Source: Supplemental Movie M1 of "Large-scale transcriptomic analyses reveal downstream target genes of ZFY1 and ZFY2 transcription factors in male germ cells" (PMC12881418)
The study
The authors use mice lacking the Y-linked zinc finger genes Zfy1, Zfy2 or both (Zfy DKO), on a C57BL/6 background, and compare their germ cells and sperm with those of wild-type XY males.

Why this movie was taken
It is one of two movies that accompany the scoring of sperm motility types in XY and Zfy DKO males. It shows live mouse sperm in a single transmitted-light field, with no fluorescent marker. The caption does not say which genotype is filmed: it is either XY or Zfy DKO, and the text cites both movies together. Motile sperm were sorted by whether they travel far along a straight path, change place slowly (often in circles), or beat the tail or twitch the head without changing place. The straight lines crossing the field are not explained. Frame interval, duration and scale are not given, and no clock is printed.

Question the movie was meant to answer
Do the sperm in this sample move, and if so, what kind of movement do they show?

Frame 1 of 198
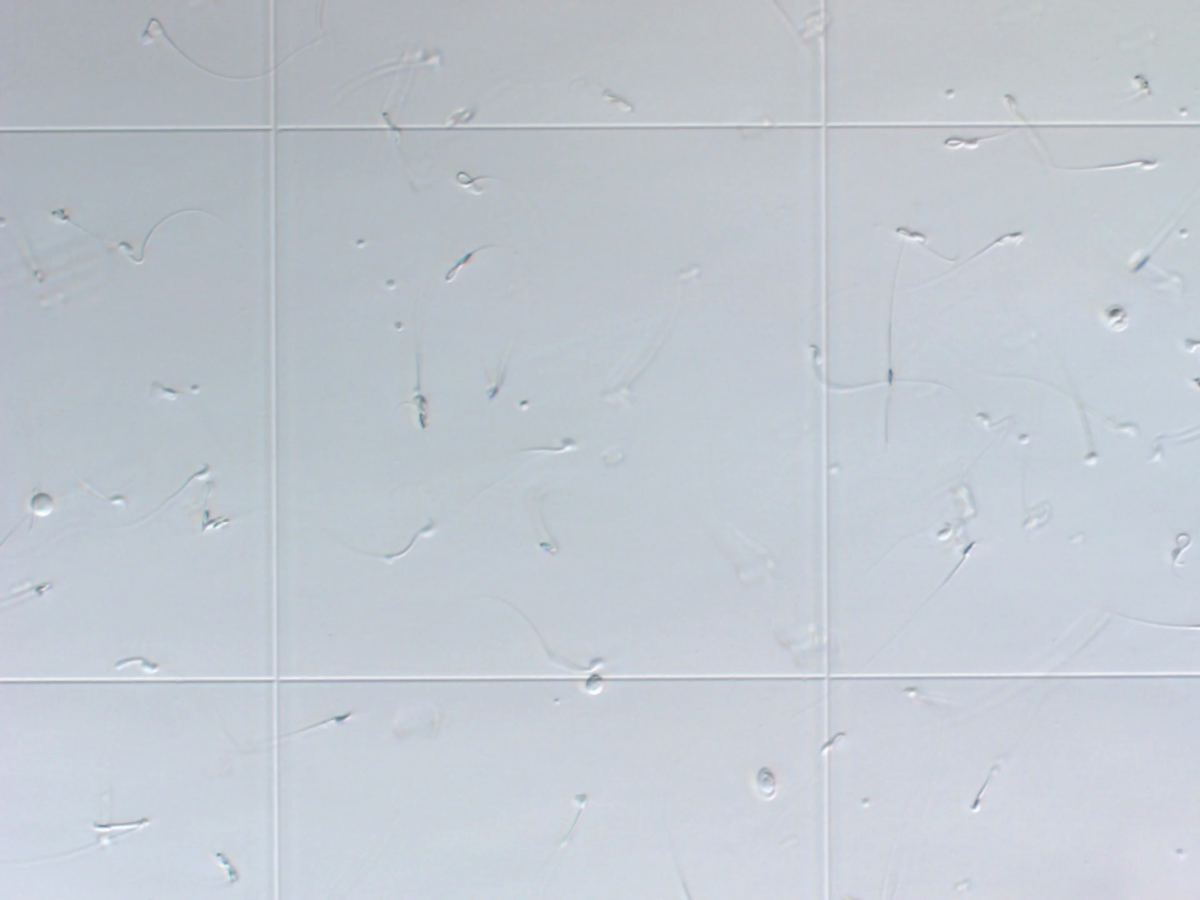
These are live mouse sperm, each built to carry a compact nucleus in a hooked head. Behind the head lies a midpiece wrapped in mitochondria, and then a long flagellum. In mouse sperm generally, dynein motors slide the microtubule doublets of the axoneme, using ATP from glycolysis and mitochondria, and regulated sliding becomes a bending wave that travels down the tail. A straight, flexible tail can push a cell forward; an asymmetric beat tends to make it circle, and a stiff or folded tail may only twitch. The movie asks which of these this sample can do. ZFY1 and ZFY2 act earlier, in developing germ cells, so any motility defect here would be a late consequence of how the sperm were built, but the genotype filmed is not stated.

The population is already mixed in form. Some sperm hold long, gently curved tails, whereas others are sharply angled or looped close to the head, a shape likely to hamper propulsion. Small round bodies lie among them, perhaps shed cytoplasmic droplets, along with larger round cells that could be immature germ cells. Faint or blurred tails may be beating or merely out of focus, so this one frame cannot show who is moving; the straight lines, probably a counting-chamber grid, offer fixed references for judging displacement.

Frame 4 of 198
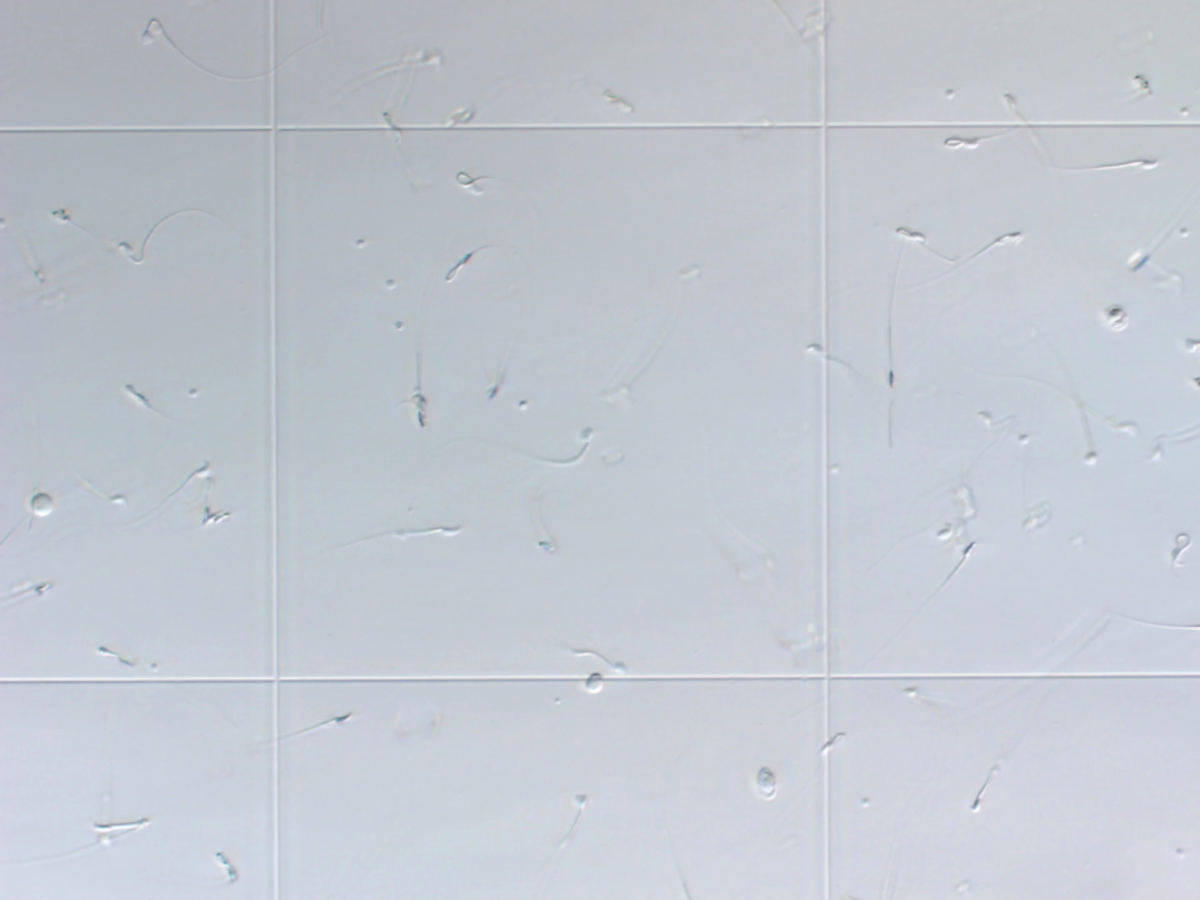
At least five sperm are motile, so in these cells dynein-driven sliding is producing bends that propel them. In the central square, one sperm swings its midpiece and tail through a bend, out to an opposite arc and then nearly straight, while its head advances. Its neighbour reverses tail curvature and also moves on, and a third slides past the round body beside it. Two more, in the left-hand square, shift the opposite way, which argues against fluid drift, as does the stillness of nearby cells and droplets.

The sperm on the right-hand grid line flips its tail between two shapes while its head hardly leaves its place: beating without progress, perhaps because the head is stuck to the glass. Its alternation in successive frames means beating is sampled too coarsely to read its frequency. Many others, including looped and sharply angled sperm but also some straight-tailed ones, do not visibly move, so tail shape alone does not explain immotility. So short an interval cannot yet separate straight swimmers from circling ones.

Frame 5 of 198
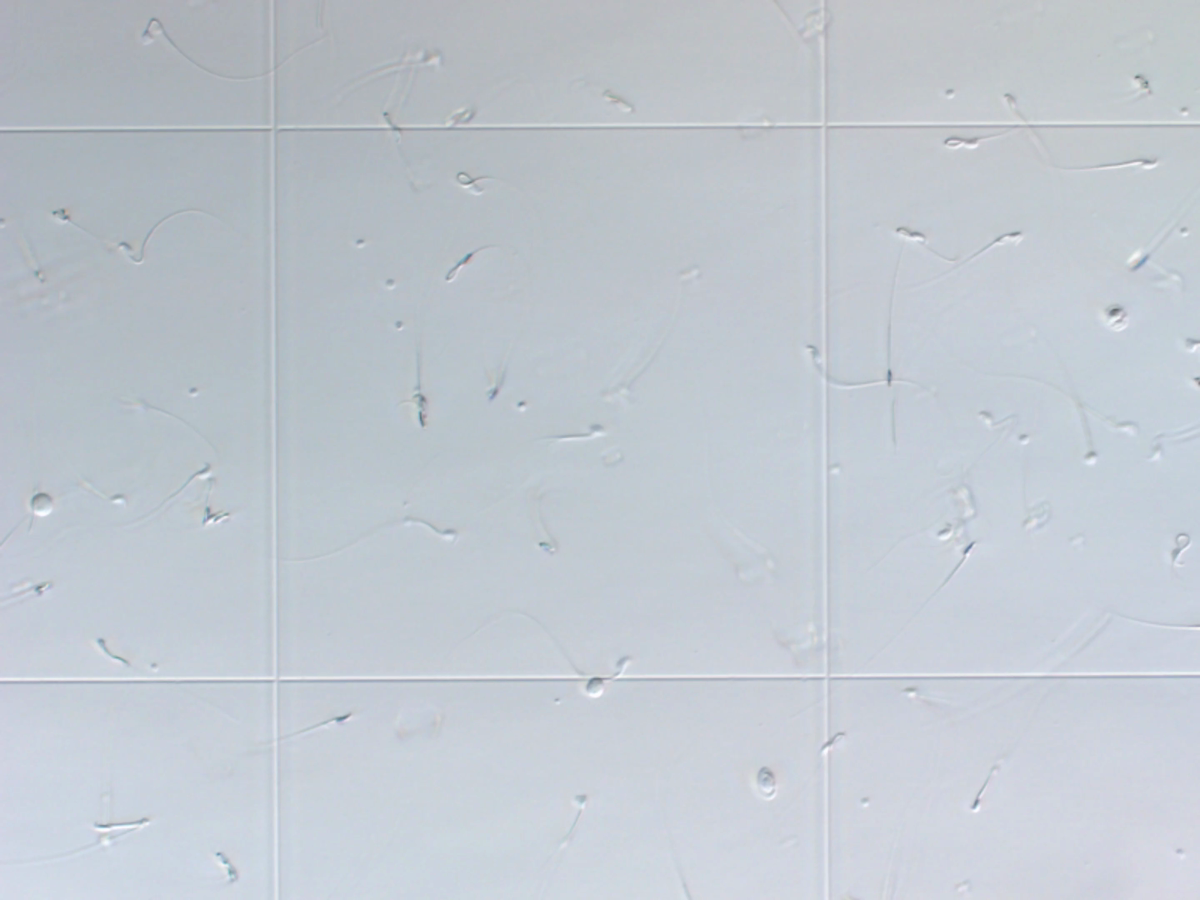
The motile sperm are each driving another bend through the flagellum, so this interval shows beating more clearly than travel. In the central square, the lower swimmer goes from nearly straight to an arched midpiece with the rest of the tail curving the other way, an S-shape expected when successive bends run along an axoneme. Its head mainly dips sideways, which is recoil against the tail and should not be counted as progress. Its upper neighbour straightens a deep curve and does gain a little ground, while the sperm by the round body swings its midpiece over that body, which barely shifts.

The two left-hand swimmers also change tail shape with little head displacement. The sperm on the right-hand grid line flips again around a nearly fixed head, strengthening the reading of beating without progress, probably through tethering. The looped and angled sperm remain still. Straight versus circling paths still need several beats to tell apart.

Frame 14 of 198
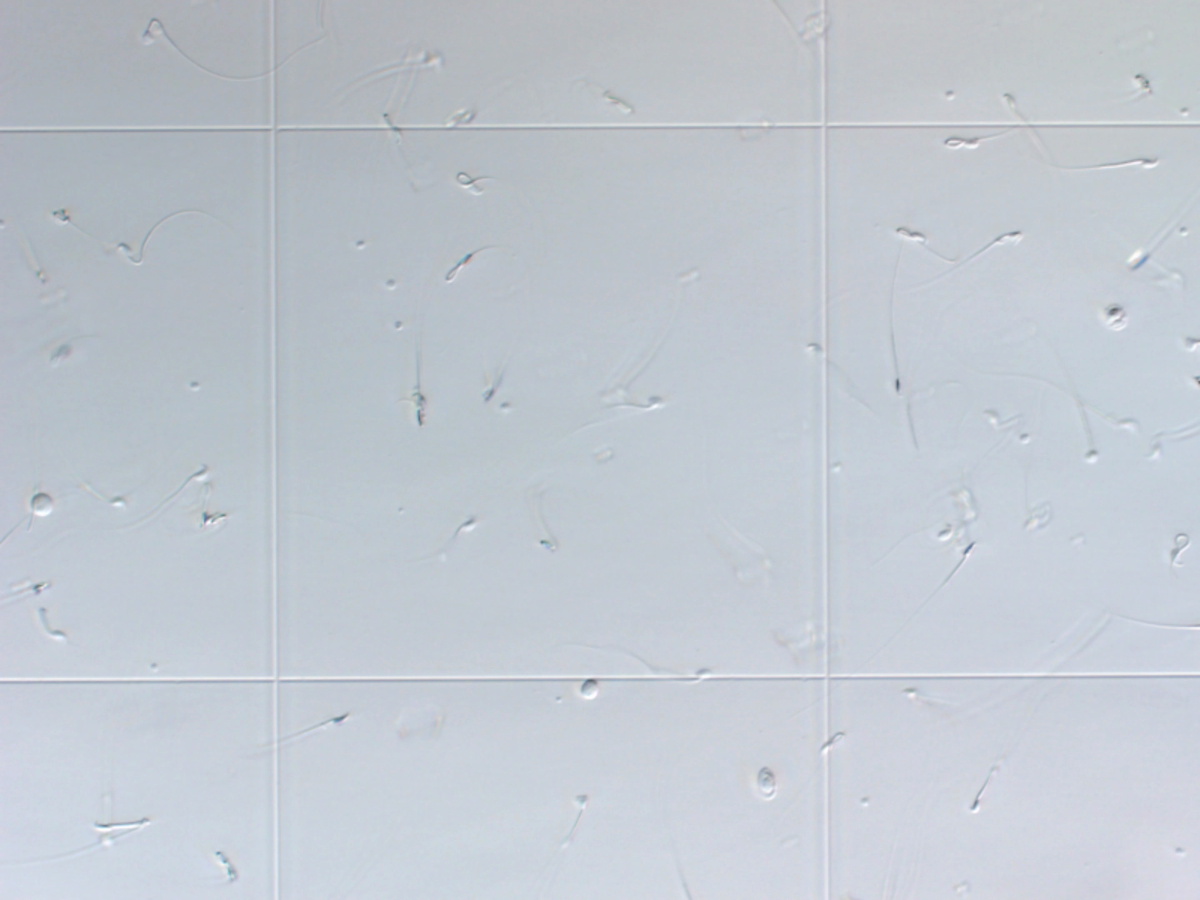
The beating sperm now separate by how well they turn bends into travel. The swimmer by the round body clears it and leaves it almost in place, so that body was free, not attached cargo. The upper central sperm and both left-hand swimmers also gain about a quarter to two-fifths of a tail length, the left-hand pair again heading the opposite way. The upper left-hand head alternates between crisp and blurred, suggesting it rolls or wobbles out of the focal plane, as freely swimming sperm often do.

The lower central sperm bends its midpiece to one side, then the other, yet advances little; its head now points across its earlier heading, which may be yaw or the start of a turn. The sperm on the right-hand grid line keeps flipping around a fixed head, and the neighbour its tail crosses rocks slightly, probably pushed passively. Looped and angled sperm stay still. Circling is still not established.

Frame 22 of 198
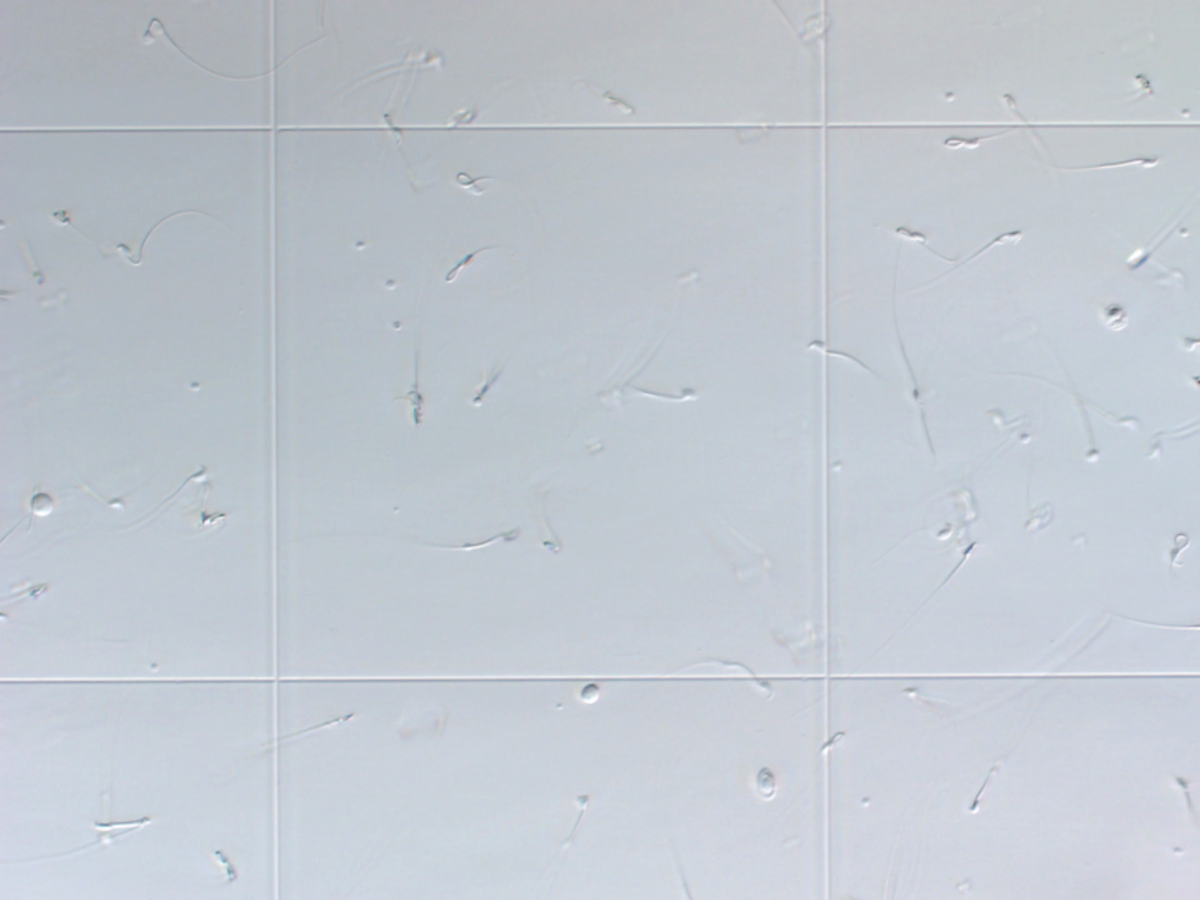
Several sperm are now making sustained progress: repeated flagellar bends add up to net travel. The swimmer that cleared the round body goes about another quarter of a tail length ahead, still on nearly the same heading. Both left-hand swimmers continue the opposite way to the field edge, the lower one trailing its long tail behind as it leaves. The two upper central-square swimmers gain less, roughly a sixth of a tail length, because much of each beat goes into side-to-side head swing. The lower of these dips and recovers its heading, so its crosswise pose in the last note was mostly yaw, not a turn.

The sperm on the right-hand grid line keeps throwing its tail through opposite bends around a fixed head, so its motor works and attachment probably prevents travel. The neighbour it crosses has shifted gradually without clear bending of its own, consistent with being pushed. Most angled or looped cells remain in place, and no swimmer has yet traced a circle.

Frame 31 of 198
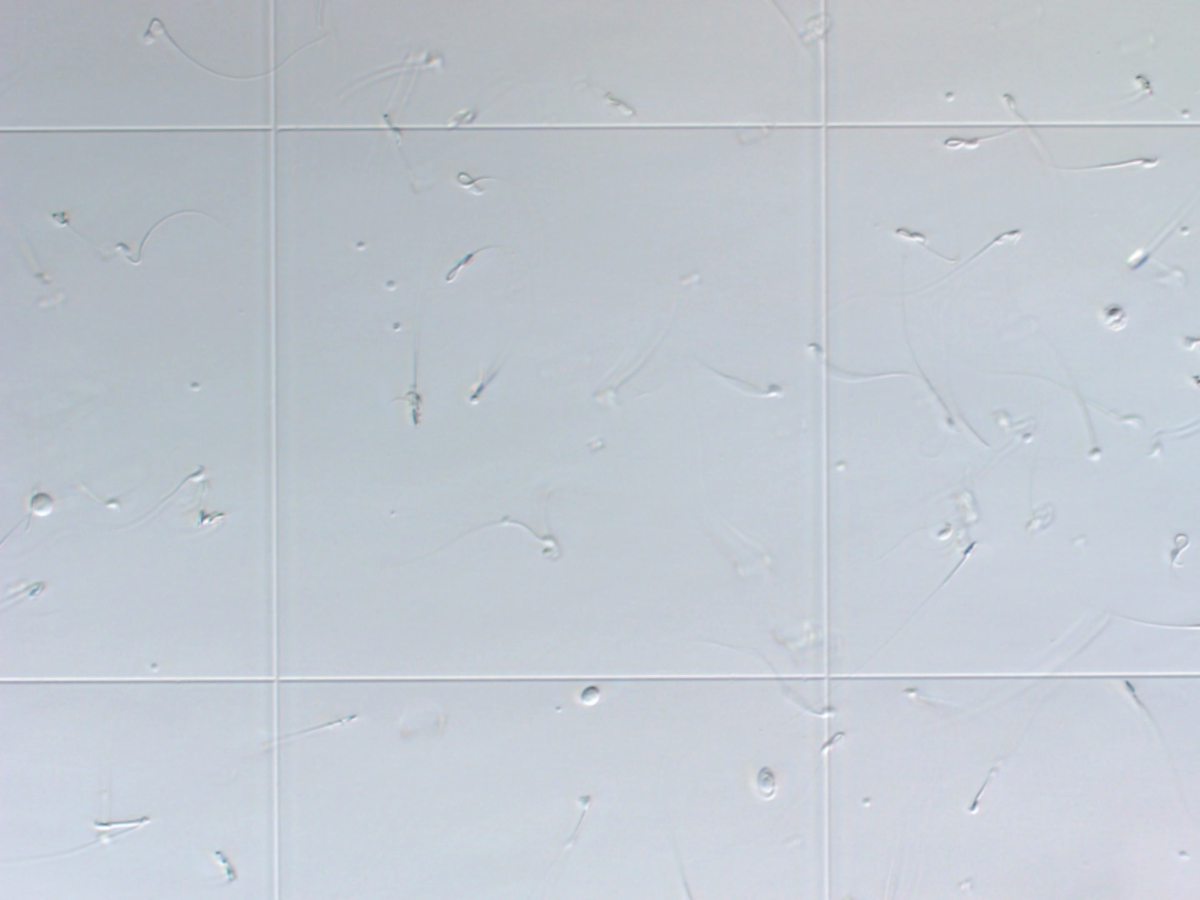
Straight, progressive swimming now shows in a newly tracked sperm, which comes in near the lower right-hand edge and covers about half a tail length, heading up and across the field against the other swimmers. Its trailing tail keeps changing curvature, so its own beat is carrying it, not a current. The upper central sperm also gains over a third of a tail length on an almost unchanged heading. The one that left the round body reaches the grid line a little more slowly, and its course has begun to tilt steadily to one side, more than 20 degrees from where it started. Head swings reverse with each beat but this tilt does not, so its beat may be slightly lopsided.

The lower central sperm reaches an immobile sperm and overlaps it while its midpiece arches; whether it is blocked or simply passing cannot yet be told. The sperm on the right-hand grid line still flips around a fixed head, and its neighbour's head shifts further along the side swept by that tail, supporting passive pushing. Looped and angled cells remain still, and no circle has been completed.

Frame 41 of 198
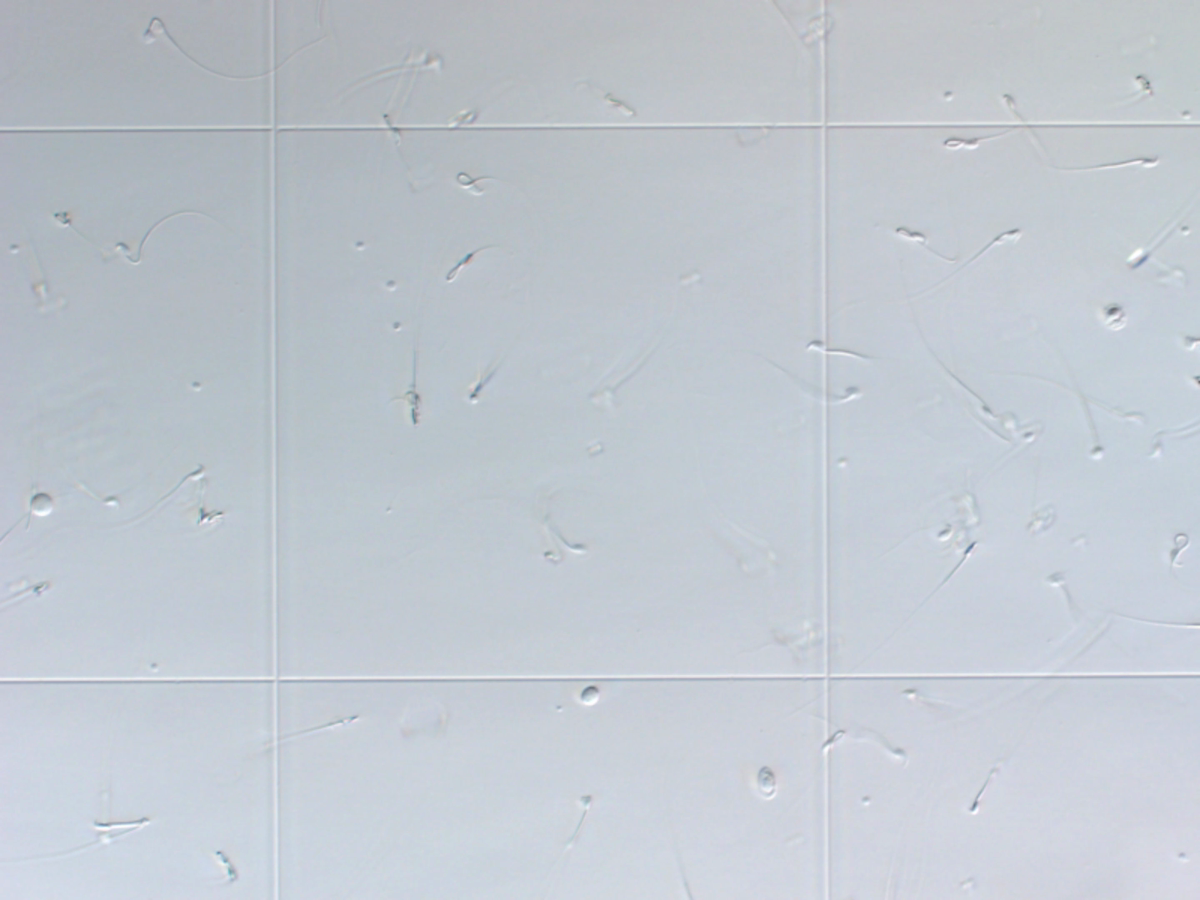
Three sperm now sustain progressive swimming, their flagellar waves yielding repeated forward gains beneath side-to-side swings. The one heading against the others is fastest. Its head zigzags with each tail reversal, and its outline shifts from narrow to broad, probably because the sperm rolls. The upper central sperm gains about a third of a tail length on a nearly level course, slipping past the attached sperm. The sperm that left the round body passes a folded, still cell, and its heading keeps turning the same way as before, so its path is becoming an arc rather than a straight line with head wobble.

The lower central sperm swings its head and midpiece across its immobile neighbour, then emerges just beyond it. It was not trapped, but side-to-side motion still costs it progress.

On the right-hand grid line, the attached sperm still beats around its fixed head. Its neighbour's head shifts late and more abruptly toward nearby cells, so passive pushing is less certain; a weak beat of its own is possible. Most looped and angled cells stay put, and no tracked swimmer has circled.

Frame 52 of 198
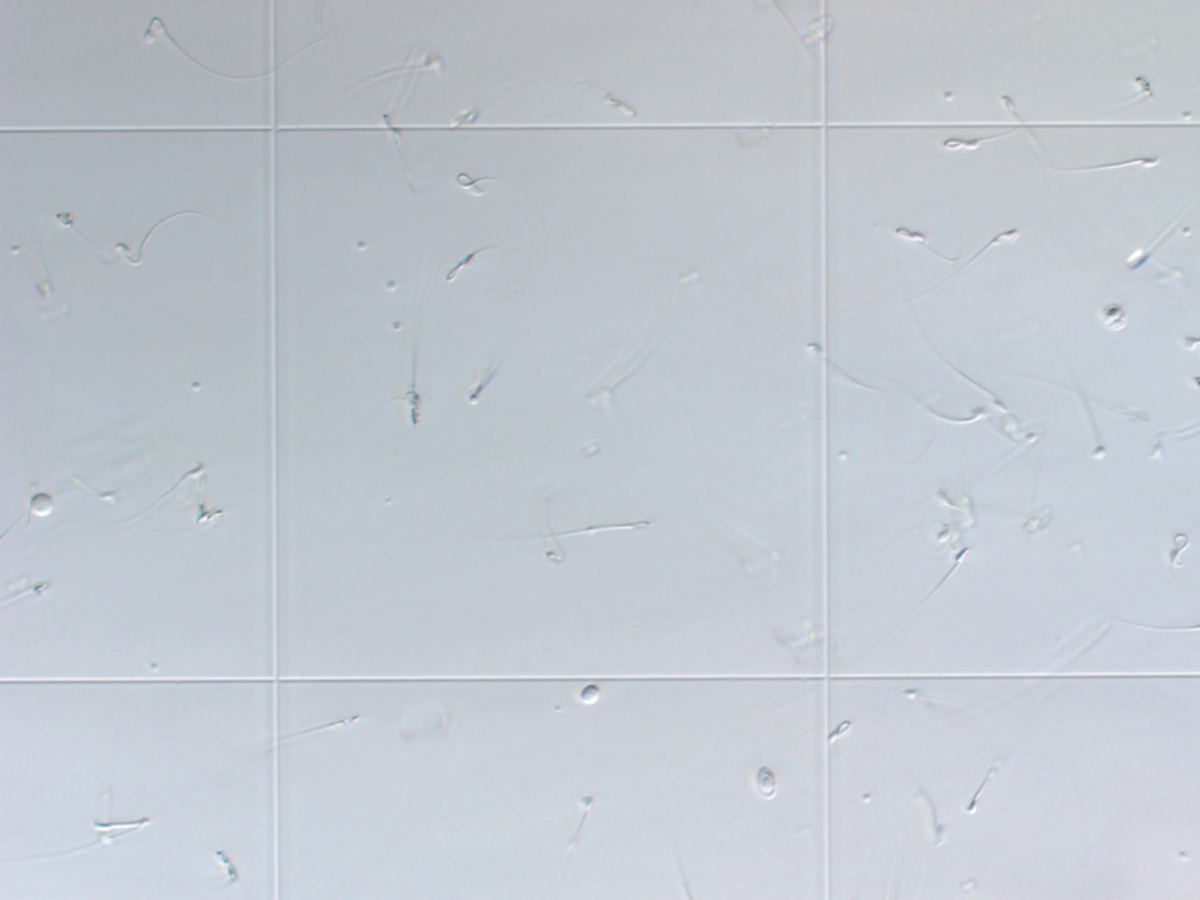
Two swimmers keep a nearly steady course while the third bends further, so successive beats are producing different paths. The sperm that left the round body is past the folded cell, and its heading has swung about 70 degrees from its original one, always the same way. The turn had begun well before it reached that cell and grew gradually, so contact alone cannot explain it; a persistently uneven beat is more likely. In other work, mouse sperm that do not roll swim in circles whose sense depends on which face of the head is down (PMC4354980). The arc here is wide, about one and a half tail lengths in radius, and not a completed circle.

The sperm heading against the others again goes furthest, passing beside a blurred round cell and reaching a clump of cells, its head still oriented forward. The upper central sperm moves nearly as far and meets the group ahead. The head there shifts only slightly, probably a nudge. The lower central sperm, clear of its immobile neighbour, gains about a quarter of a tail length despite wide head swings. The attached sperm still beats in place, and most looped or angled cells remain still.

